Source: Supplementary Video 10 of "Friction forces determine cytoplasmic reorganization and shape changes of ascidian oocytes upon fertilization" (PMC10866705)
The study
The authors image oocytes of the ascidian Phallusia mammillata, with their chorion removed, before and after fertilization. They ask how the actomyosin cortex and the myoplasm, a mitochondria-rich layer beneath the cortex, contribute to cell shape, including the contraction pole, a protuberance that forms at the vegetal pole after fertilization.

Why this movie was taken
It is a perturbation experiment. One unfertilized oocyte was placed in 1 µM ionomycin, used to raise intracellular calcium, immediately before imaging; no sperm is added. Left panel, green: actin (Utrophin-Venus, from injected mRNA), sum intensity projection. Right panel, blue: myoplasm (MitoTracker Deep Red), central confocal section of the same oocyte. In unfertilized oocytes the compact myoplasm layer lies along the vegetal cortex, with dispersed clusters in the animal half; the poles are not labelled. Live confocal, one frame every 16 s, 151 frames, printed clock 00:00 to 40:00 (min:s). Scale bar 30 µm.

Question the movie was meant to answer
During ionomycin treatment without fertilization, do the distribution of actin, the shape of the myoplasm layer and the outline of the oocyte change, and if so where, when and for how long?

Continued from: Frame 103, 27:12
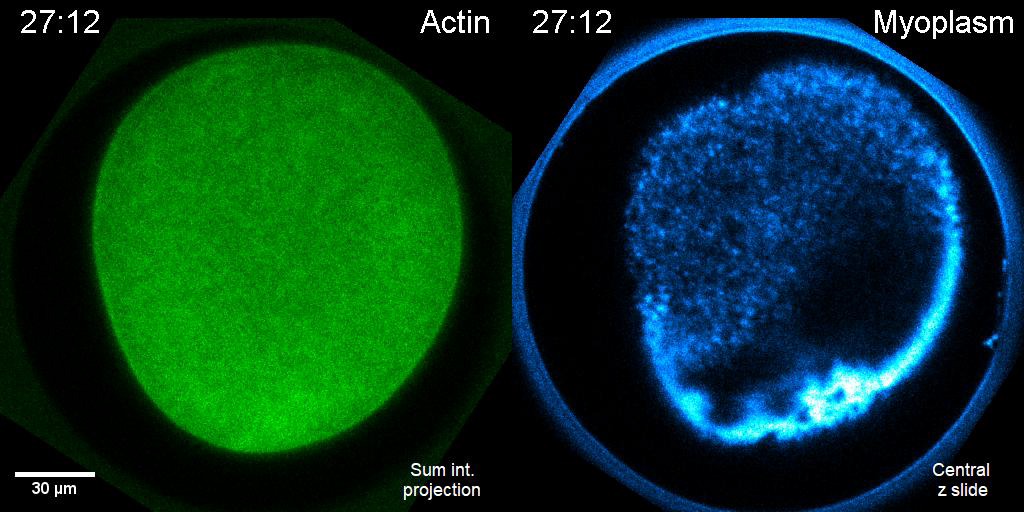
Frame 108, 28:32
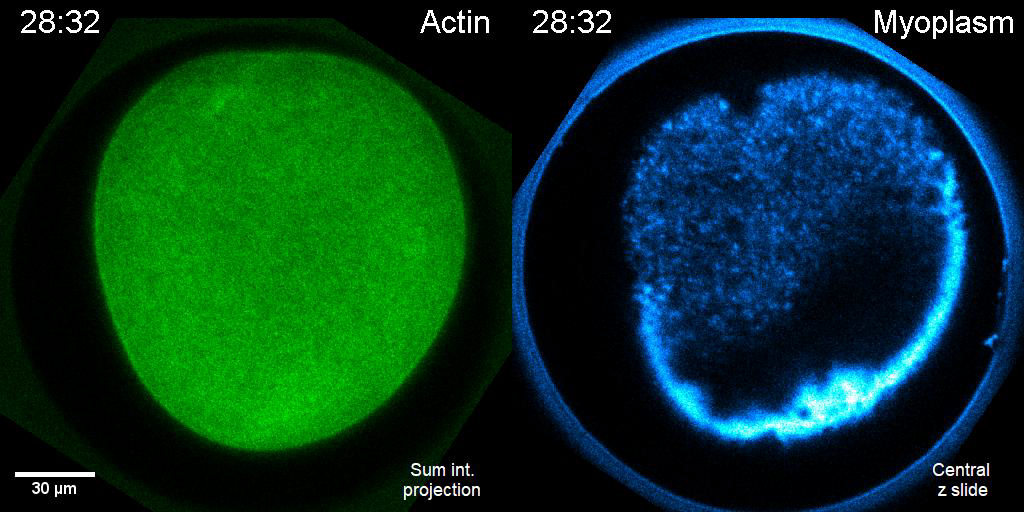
The unfertilized oocyte has organised a local actin structure in its animal half, probably where meiosis is resuming. From about 27:28–27:44, Utrophin-Venus reports a faint actin arc, roughly 10 µm across, which persists close to the step in the mitochondrial border. There the step deepens into a narrow notch, several micrometres wide with mitochondria on both sides. The animal end also flattens and retreats about 2 µm. In this study's fertilized oocyte the animal side flattens similarly for a few minutes before a polar body becomes visible there, so actin assembling over an eccentric meiotic spindle would fit, but here neither spindle nor polar body is identifiable.

The vegetal contraction is beginning to release. On the flank that had led, the myoplasm reverses and moves back toward the animal pole by about 5 µm, while the opposite flank barely moves. The middle fold nearly disappears, the shoulder softens, the outer cleft shallows and the inner haze fades, while the crumpled mass broadens. The vegetal Utrophin-Venus patch also loses contrast, so compression is probably weakening, although the oocyte is still pear-shaped. Dispersed mitochondria withdraw from the layer, widening the gap between them; a focal shift could contribute. No distinct contraction pole has formed.

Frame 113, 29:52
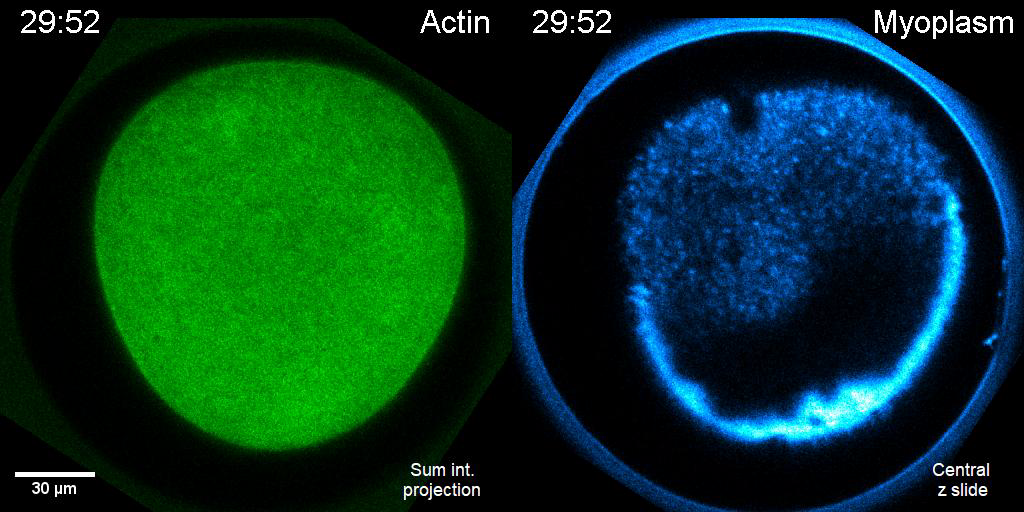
The unfertilized oocyte is easing its vegetal contraction and rounding up, although its myoplasm stays partly folded. The animal end retreats another 3–4 µm while the vegetal end stays put, so the cell shortens by about 4 µm, and its flattened animal face becomes a smoother dome. The Utrophin-Venus patch steadily merges into the surrounding signal, so the actin cap is probably dispersing or turning over. The myoplasm on the flank that had led slides back animally by another 1–3 µm. The outer cleft fills almost completely and that flank's shoulder flattens, but the crumpled mass on the other side remains, so the mitochondrial layer is releasing compression unevenly or slowly.

The animal notch persists and moves inward with the mitochondrial border, favouring a maintained local structure over a passing dent. The nearby actin arc is blurred but still detectable; no polar body is visible, so resumed meiosis remains a guess.

Deeper mitochondria gather into a rounded lobe, widening the clear zone above the vegetal layer, perhaps through internal flow, though a focal shift could contribute.

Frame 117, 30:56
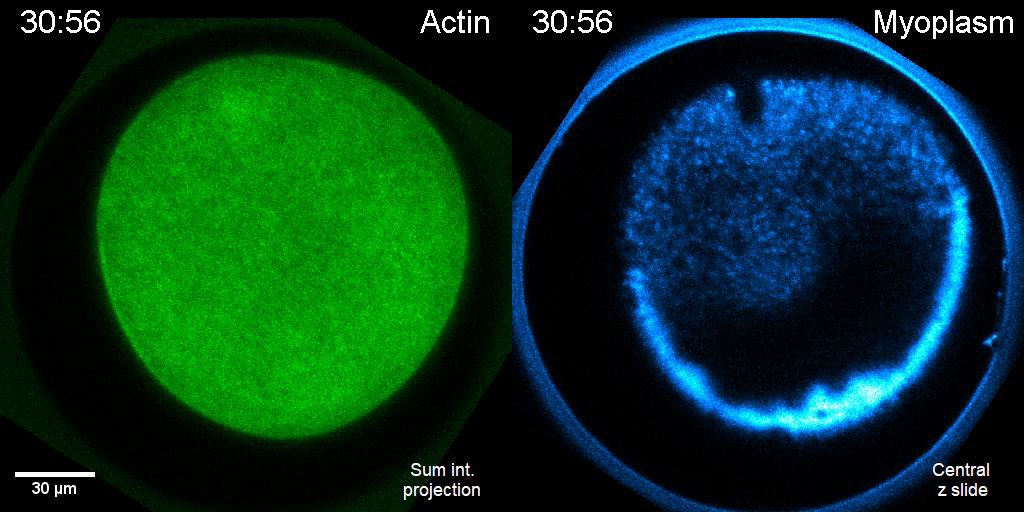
The unfertilized oocyte goes on losing its pear shape, so the vegetal contraction is probably still relaxing. Mostly after 30:24, its vegetal end retreats about 4 µm while its animal end moves outward by about 2 µm. Width barely changes, so the cell drifts animally and shortens by about 2 µm; the clearer sign of relaxation is that its straight vegetal flank becomes convex. Utrophin-Venus shows no distinct vegetal cap. The myoplasm on the flank that had led slides back animally by another 3–5 µm, so its earlier retreat is being reversed.

The folds do not open with it. The layer moves with the cortex and the last outer notch fills in, yet that flank's shoulder and the two-lobed crumpled mass persist, with one inner fold even slightly sharper. The sheet is probably slow to recover or has deformed plastically, unless residual local tension holds it.

The animal notch becomes a narrower, better-defined slot, and the Utrophin-Venus arc condenses into a compact patch directly over it. Their shared position strengthens the case for one local cortical structure, possibly at the meiotic spindle site, but no polar body is visible.

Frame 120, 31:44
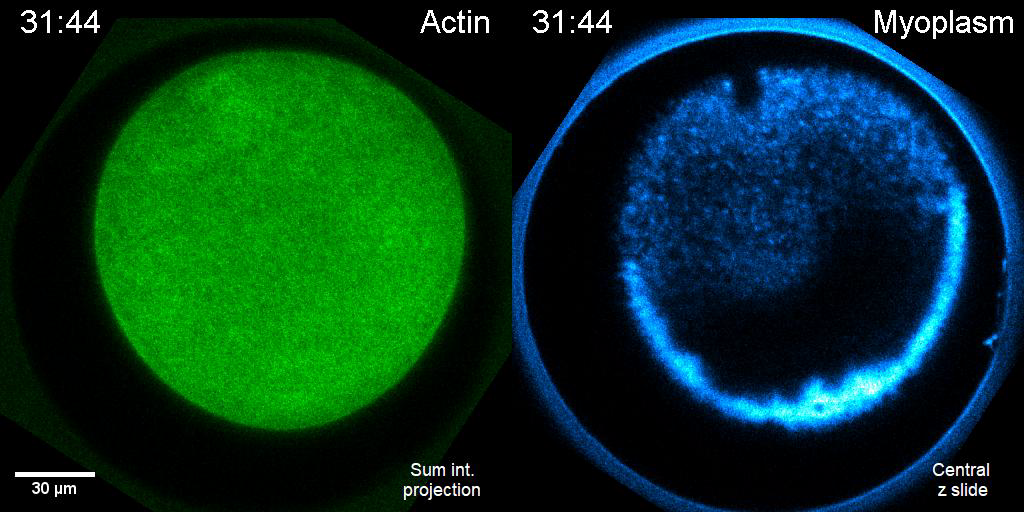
The unfertilized oocyte has almost regained a round outline, so its vegetal contraction is probably still relaxing. Its vegetal end retreats another 3–4 µm, while the animal end advances about 2 µm and width stays the same. The cell therefore shortens by only 1–2 µm, and much of the movement is drift. No distinct Utrophin-Venus cap returns.

The myoplasm still lags behind the cortex. The opposite shoulder softens slightly, but the crumpled mass keeps its two lobes. A small MitoTracker-poor pocket, about 2 µm across, persists inside it, perhaps a remnant of the outer cleft sealed in as the sheet folded. The persistent folds favour slow or plastic recovery.

Dispersed mitochondria move back toward the animal cortex by about 4 µm, more than the outline does, so their exclusion there is easing or the section has shifted. The notch persists but opens slightly at its mouth. The nearby actin patch fades, then returns broader, so its condensation at 30:56 was not sustained. No polar body is visible.

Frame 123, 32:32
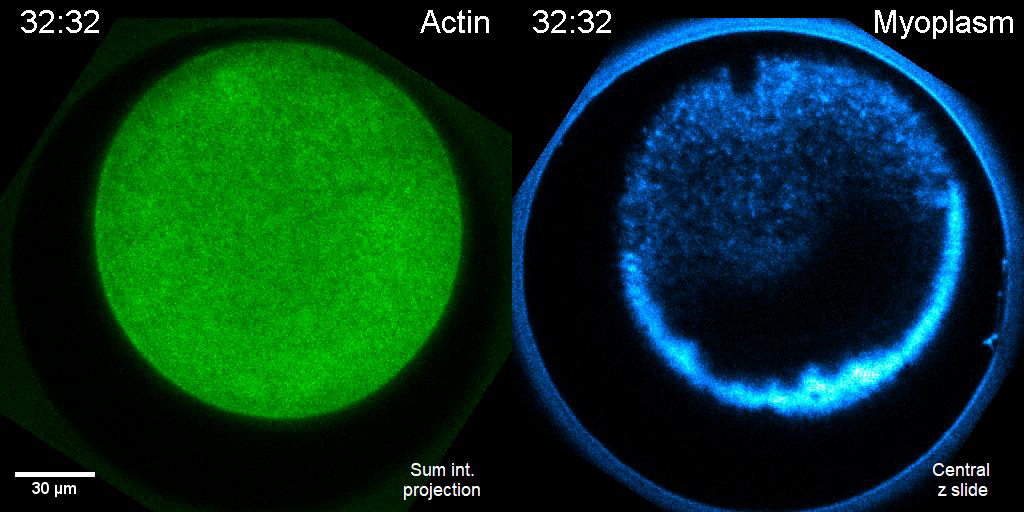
The unfertilized oocyte has probably finished most of its shape relaxation. Its vegetal and animal ends both move about 4 µm animally, so its length is unchanged, and width falls by only about 1 µm. This is almost pure drift of a nearly round cell. Utrophin-Venus shows no distinct vegetal cap to indicate renewed contraction.

The myoplasm still does not flatten. Its two-lobed mass, the opposite shoulder and the small internal pocket travel with the cortex, although the pocket loses some contrast, as though mitochondria were filling it. Folds that outlast both the actin cap and the pear shape favour slow or plastic recovery over continuing compression, although weak residual tension cannot be excluded.

The animal notch also moves with the cell and keeps its width and depth, so it is anchored to the cortex. The Utrophin-Venus patch over it sharpens into a short streak at 32:00 and remains fairly compact. Repeated fading and return at the same place suggests actin turnover at a stable site, possibly above the meiotic spindle. No polar body is visible.

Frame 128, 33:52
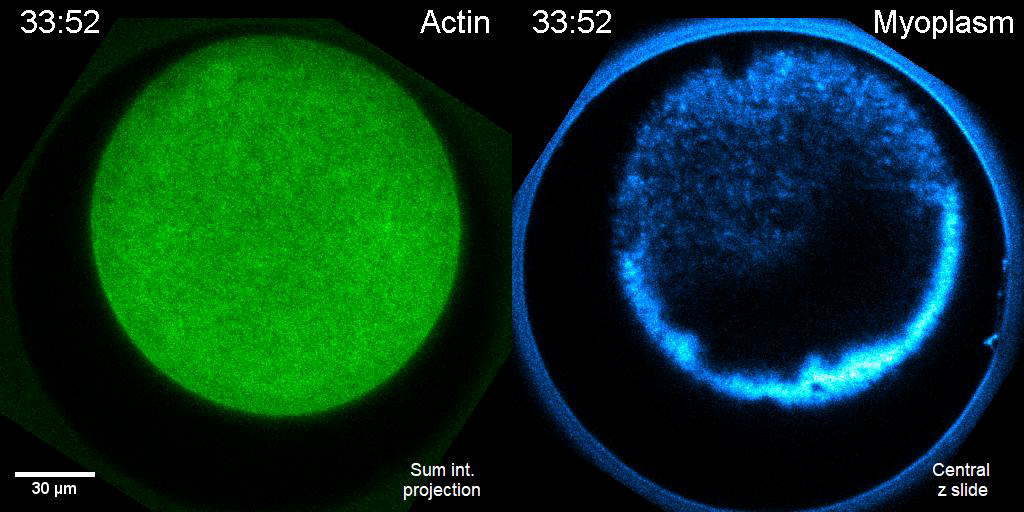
The unfertilized oocyte has settled into an almost round shape while its myoplasm stays folded, so the mitochondrial layer keeps a record of a contraction that the outline has largely lost. Cell length and width hardly change, and Utrophin-Venus shows no returning vegetal cap. The two-lobed mass and opposite shoulder persist, the shoulder slightly better defined, which still favours slow or plastic recovery, although weak tension below detection remains possible.

The small MitoTracker-poor pocket grows more distinct from about 32:48, so I was wrong to suggest at 32:32 that mitochondria were filling it. The layer's vegetal face moves inward by about 2–3 µm, while the actin outline there moves only about 1 µm. A slight roll or focal shift could explain both changes without renewed compression.

The animal notch becomes shallower and wider as mitochondria approach its mouth. The Utrophin-Venus patch beside it is compact at 33:04, then fades, so the local cortical structure may be weakening or leaving the section. No polar body is visible.

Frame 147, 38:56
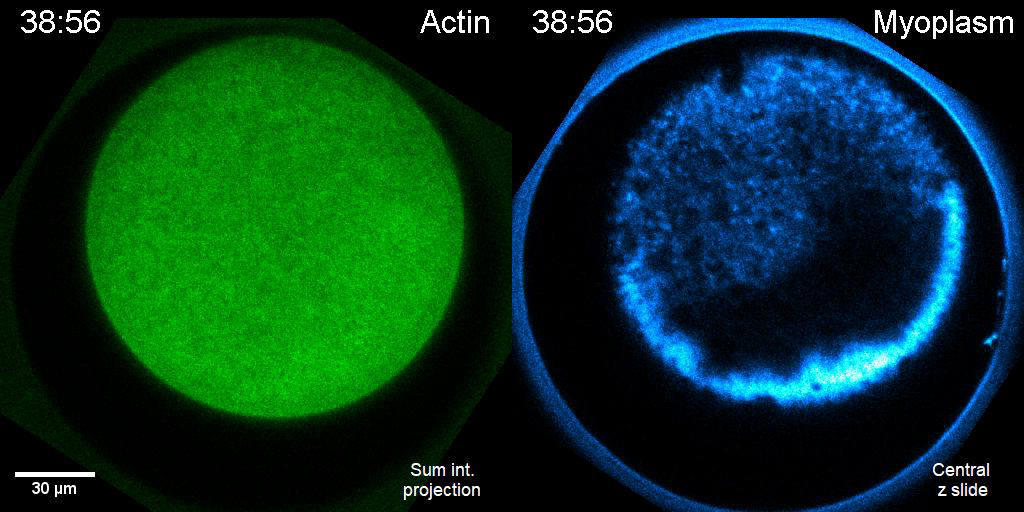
The unfertilized oocyte finishes rounding up: over these five minutes it widens by 2–3 µm while its length hardly changes, so width and length are now equal within a micrometre. Falling cortical tension probably allows this. Utrophin-Venus becomes slightly brighter over the vegetal half, and clusters on the shoulder's flank drift about 5–6 µm vegetally, but no cap edge forms and a slight roll explains part of the drift. Weak residual flow is possible; renewed contraction is not shown.

The myoplasm still does not smooth. The two lobes of the thick mass, the step beside them and the shoulder keep nearly the same relief; only the small pocket shrinks slightly. Folds this stable favour lasting deformation or slow recovery. On the shoulder's flank, the layer's upper part loosens into clusters.

Dispersed mitochondria become denser again in deeper cytoplasm and approach that flank, with small gaps a few micrometres wide, perhaps around yolk or vesicles; a focal shift could contribute.

The animal notch narrows and deepens again, so my suggestion that its structure was weakening looks wrong. It persists although the Utrophin-Venus patch is no longer distinct. No polar body or contraction pole is visible.

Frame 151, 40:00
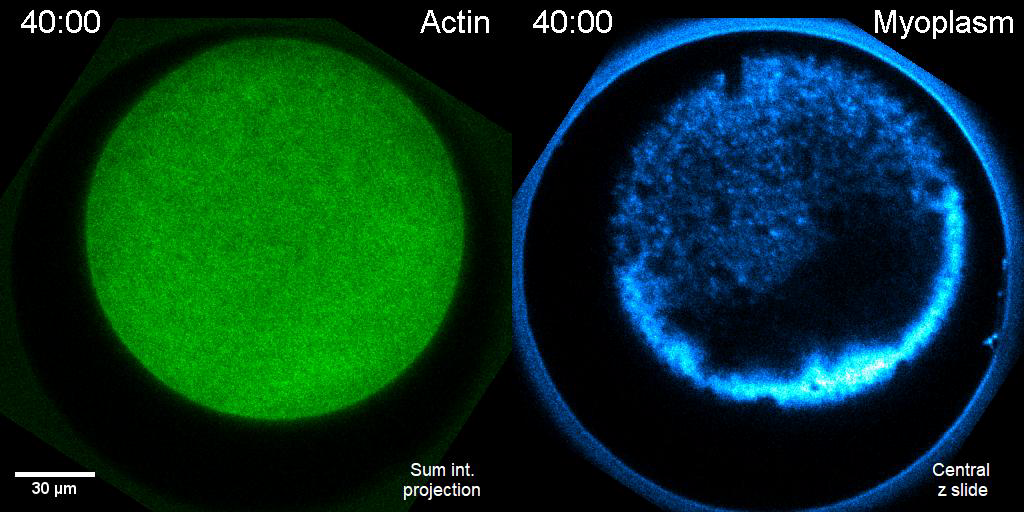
The unfertilized oocyte has reached a near-steady state: it stays round, its length and width do not measurably change, and no contraction pole or polar body is visible. Utrophin-Venus remains brighter over the vegetal half, only slightly more than at the start of the movie, and forms no cap edge, so any lasting actin bias is weak.

The myoplasm stays folded. The thick mass, its inner step and the shoulder remain, the step perhaps slightly sharper, and the small pocket is still faintly present. The layer has now stayed uneven for about ten minutes after the cap dispersed, which favours lasting deformation over slow elastic recovery, though undetected residual tension is possible. The animal notch also persists beside a small mitochondrial cluster, so its structure is stable, but its link to meiosis remains unproven.

Across the movie, ionomycin without sperm was followed by a vegetal actin cap, myoplasm buckling and a transient egg then pear shape, then rounding. Calcium is therefore probably enough to start the contraction, but here the oocyte did not form a distinct contraction pole.

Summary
Raised calcium probably activated actomyosin contraction in this unfertilized oocyte, and the cortex pulled the attached myoplasm vegetally, although neither calcium nor myosin was imaged. The oocyte stayed quiet for about four minutes. Utrophin-Venus then rose vegetally, with a clear actin cap by about 05:36. The mitochondrial layer roughened from 05:20 and resolved into three folds by 08:32. These closed up from about 20 to 11–14 µm apart by 20:32, then crumpled unevenly; the densest folds lie opposite the flank whose upper edge retreated most.

The outline followed later. The oocyte lengthened from about 13:00, was 6% longer than wide at 18:40 and about 13% at 25:20–26:00, and was pear-shaped around 27:12–28:32. The flank that had led then slid back by roughly 10–17 µm, the actin cap merged into its surroundings near 29:52, and the cell was almost round by 31:44. The myoplasm stayed thick and folded to 40:00. Dispersed mitochondria invaded deeper cytoplasm from about 16:00–17:04; there they became sparser after 30:00 and denser again after 36:00, partly perhaps through a focal shift.

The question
Yes, all three change, mainly at the vegetal side. Actin forms a cap there from about 04:00–05:36 until about 29:52, with varying contrast. The myoplasm buckles from 05:20 and remains uneven at 40:00. The outline lengthens from about 13:00, tapers vegetally to about 29:52, then rounds. No distinct contraction pole forms, whereas in this study's fertilized oocyte one is clear by about 3 min on its clock and nearly absorbed by 15 min.

The movie answers clearly that these changes occur without sperm, and partly answers where and when, because roll, drift and focal shift affect positions and the projection blurs the cap. It does not prove that calcium was the cause: this is one oocyte, with no solvent control or calcium readout, and in starfish oocytes ionomycin also remodels cortical actin [PMC3377674].

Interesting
Lasting folds: The myoplasm stays folded about ten minutes after the cap disperses, even though one flank slid back; in the fertilized oocyte the layer is largely smooth by 15 min. It may deform plastically, or weak tension may persist. I am confident of the persistence, not the cause. Inhibit myosin or ablate the cortex after rounding and see whether the folds relax.

Animal site: An actin patch sits on the animal-pole rim until about 15:00. Close to the same place, a MitoTracker-poor step appears from about 25:00, becomes a notch that persists to 40:00, and carries a transient actin patch from about 27:28, as the animal end flattens. It could mark a resuming meiotic spindle or failed polar body emission. I am confident of the patch and notch but unsure of meiosis. Image tubulin, chromosomes and membrane together.

One-sided reorganisation: Between 16:16 and 25:36 one flank's myoplasm retreats far more than the other's, beyond what in-plane roll explains, while folds crowd opposite. Contraction may be off-axis without sperm cues. I am moderately sure, since tilt could contribute. Track cortical beads and mitochondria in full volumes, with spindle position marked, across many oocytes.

